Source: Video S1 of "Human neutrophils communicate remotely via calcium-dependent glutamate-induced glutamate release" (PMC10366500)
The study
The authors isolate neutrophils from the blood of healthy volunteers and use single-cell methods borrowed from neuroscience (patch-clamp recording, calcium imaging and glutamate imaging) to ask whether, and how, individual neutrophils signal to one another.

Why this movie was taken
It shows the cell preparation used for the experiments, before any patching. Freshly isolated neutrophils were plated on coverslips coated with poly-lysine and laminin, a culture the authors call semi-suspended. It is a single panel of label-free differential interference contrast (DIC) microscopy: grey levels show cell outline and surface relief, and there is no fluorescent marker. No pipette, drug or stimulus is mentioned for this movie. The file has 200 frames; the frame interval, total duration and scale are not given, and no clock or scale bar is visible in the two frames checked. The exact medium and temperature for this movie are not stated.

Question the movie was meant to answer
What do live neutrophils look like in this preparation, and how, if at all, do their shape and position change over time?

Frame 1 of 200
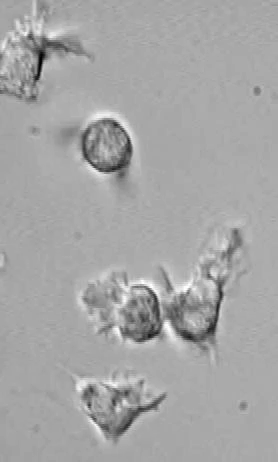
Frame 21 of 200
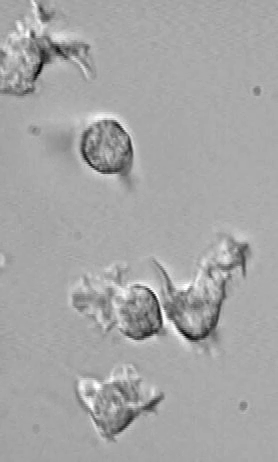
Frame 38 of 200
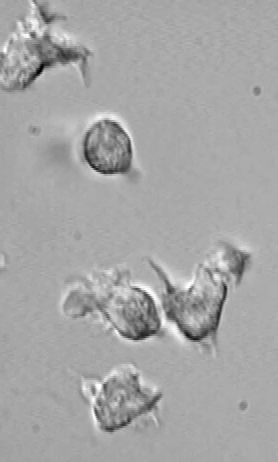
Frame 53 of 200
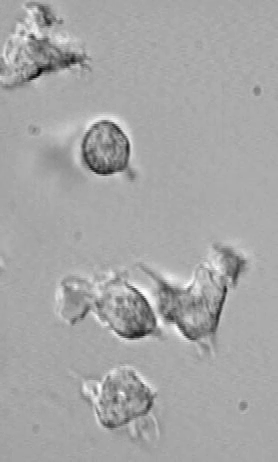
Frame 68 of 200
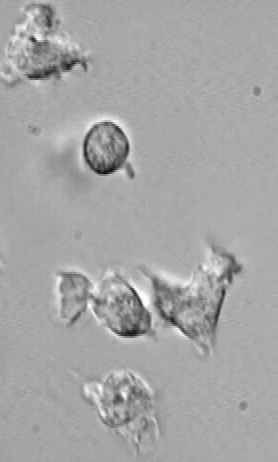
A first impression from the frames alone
The round cell's protrusions swing around it in one direction, as if the cell twists or a protrusive wave circles its edge. Frames: the blurred extension starts slightly above the mid-height of one side. It is below that level by about frame 68, and an extension lies under the body by about 97-120. The stalk on the opposite underside also swings in the same rotational sense until about frame 68. The body centre hardly moves. The notes treated these shadows only as extensions that grow, tilt or change focus. Inference: a loosely held cell could be slowly turning on a small attachment. A protrusive zone could instead travel around its cortex, as lateral actin waves are known to do in leukocytes. After about frame 79 the stalk stops turning while the lower shadow grows, so rigid rotation alone does not fit. The shadow that appears then may be a new protrusion.

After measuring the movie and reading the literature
Round neutrophil's protrusions sweep sideways while body barely turns
In one loosely attached human neutrophil, two blurred protrusions slid the same way around the cell edge for about 45 movie frames while the granular interior turned only about 3 degrees, but the shared direction did not last and was not seen in other cells.

This rests on one cell in one movie, without a time scale, z-stack or actin label, so cause and mechanism are untested.

A nearly round neutrophil, apparently held by a small attachment, carries blurred extensions outside the focal plane. The first reader saw them swing round the body in one direction and proposed a twisting cell or a protrusive wave.

The early swing is real. The left extension moves smoothly counter-clockwise from 197 to 162 degrees over frames 1-70, and the lower-right stalk from 67 to 46 degrees over frames 1-65. Each was found in every frame, with no step above 3 degrees. A fixed centre gives similar early angles, and dust specks do not drift.

One lasting direction is not supported. After frame 65 the stalk turned back, to 54 degrees, while the left extension continued. A later upper-left extension went clockwise, from 201 to 230 degrees. The left shadow became two lobes. Its upper lobe ended at 144 degrees, a sweep of 53 degrees; a figure of 95 holds only if the strengthening lower lobe, perhaps new growth, is the same structure.

The body does not turn as a solid object with its extensions. The granular interior turned about 3 degrees by frame 41, when the left extension had moved 24 and the stalk's tip 19. The same flow measurement recovered 26-28 degrees of an imposed 28. A slow minor turn exists in the same sense, and its size late in the movie depends on settings. A twist or tilt of the unseen lower part cannot be excluded.

Evidence that the roots travel along the cortex is weak. The stalk's base moved only about 7 degrees by frame 41, and the left extension's root is invisible. Bending of flexible protrusions may be enough.

It did not repeat. In two calcium movies, 0 of 6 tracked cells with a clear protrusion moved 40 degrees or more, and the senses were mixed. Those movies are not time-matched and see thin protrusions poorly. In the main movie another, spreading cell gave a crude shift as large in the opposite sense.

Best reading: free pseudopods shifted or bent sideways on a nearly still body, mixed with growth and retraction. The paper mentions pseudopod motility and plasticity but neither describes nor plots this. The nearest known case is tail-attached and swimming Dictyostelium, whose pseudopods become bumps travelling to the rear; travelling curvature waves, perimeter-travelling protrusions and free-standing pseudopods of neutrophil-like cells are also known. What remains new is a single human neutrophil example.

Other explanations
1. RIGID TURN of the whole cell about the optical axis: interior about -3° against -24° (left) and -19° (stalk tip) by frame 41, with passing controls. Excluded as sole cause, real as a minor part. 5%. After frame 65 stalk and left shadow move in opposite senses, which a rigid turn cannot give.
2. TWIST of the lower part on its attachment, or out-of-plane tilt: not testable in one focal plane. Flow translation (+6.9 y/-8.0 x px) differs from the centroid shift (+9.7/-4.6) by about 3 px per axis: no large roll, some tilt allowed. 15%.
3. GROWTH, RETRACTION AND FOCUS CHANGE of separate protrusions: likely for the lower lobe and for the stalk, which goes from blurred to sharp; less likely for single bands found in every frame with steps of 3° or less. 18% as whole cause.
4. OTHER CELL'S SHADOW or stage drift: shadows stay beside this cell and sharp processes appear there by frames 125-155; specks fixed. 2%.

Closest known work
NEAREST: PMC3212573 (opened). Tail-attached and swimming Dictyostelium extend pseudopods that become side-bumps travelling to the rear. Same: weakly held amoeboid cell with free protrusions moving along it. Differs: Dictyostelium; rearward flow, whereas here both extensions first go in one rotational sense.
PMC3305346 (opened): travelling curvature waves in non-adherent Dictyostelium; cells over a cliff edge swing back and forth. Same kind; other species.
PMC3914813 (opened): says protrusions travelling round the perimeter and lateral waves in spreading cells are known. Differs: flat lamellipodia, model.
PMC5614560 (opened): HL-60 neutrophil-like cells make free-standing lamellar pseudopods without a surface; no circling in passages read.
Barry & Bretscher 2010 (neutrophils can swim): seen only as a citation.
LEFT AS NEW: one primary human neutrophil example, with interior turn measured alongside.

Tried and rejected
Gradient-threshold mask: centroid unstable from about frame 112, replaced by radial edge fit. Windowed angle tracker limits steps, so repeated with unconstrained peak finding. Rigid turn: rejected by flow and polar correlation with controls. Common handedness: other cells in the main movie give mixed signs (sums over first 12 windows +3, -8, -5, +10 against -45 for this cell), but the two pair trackers merged, and the bottom cell shows +60 over windows 8-19, the opposite sense and larger, though it is spreading and cut by the frame edge. First mmc4 tracker had merged cells, replaced by strict tracking.

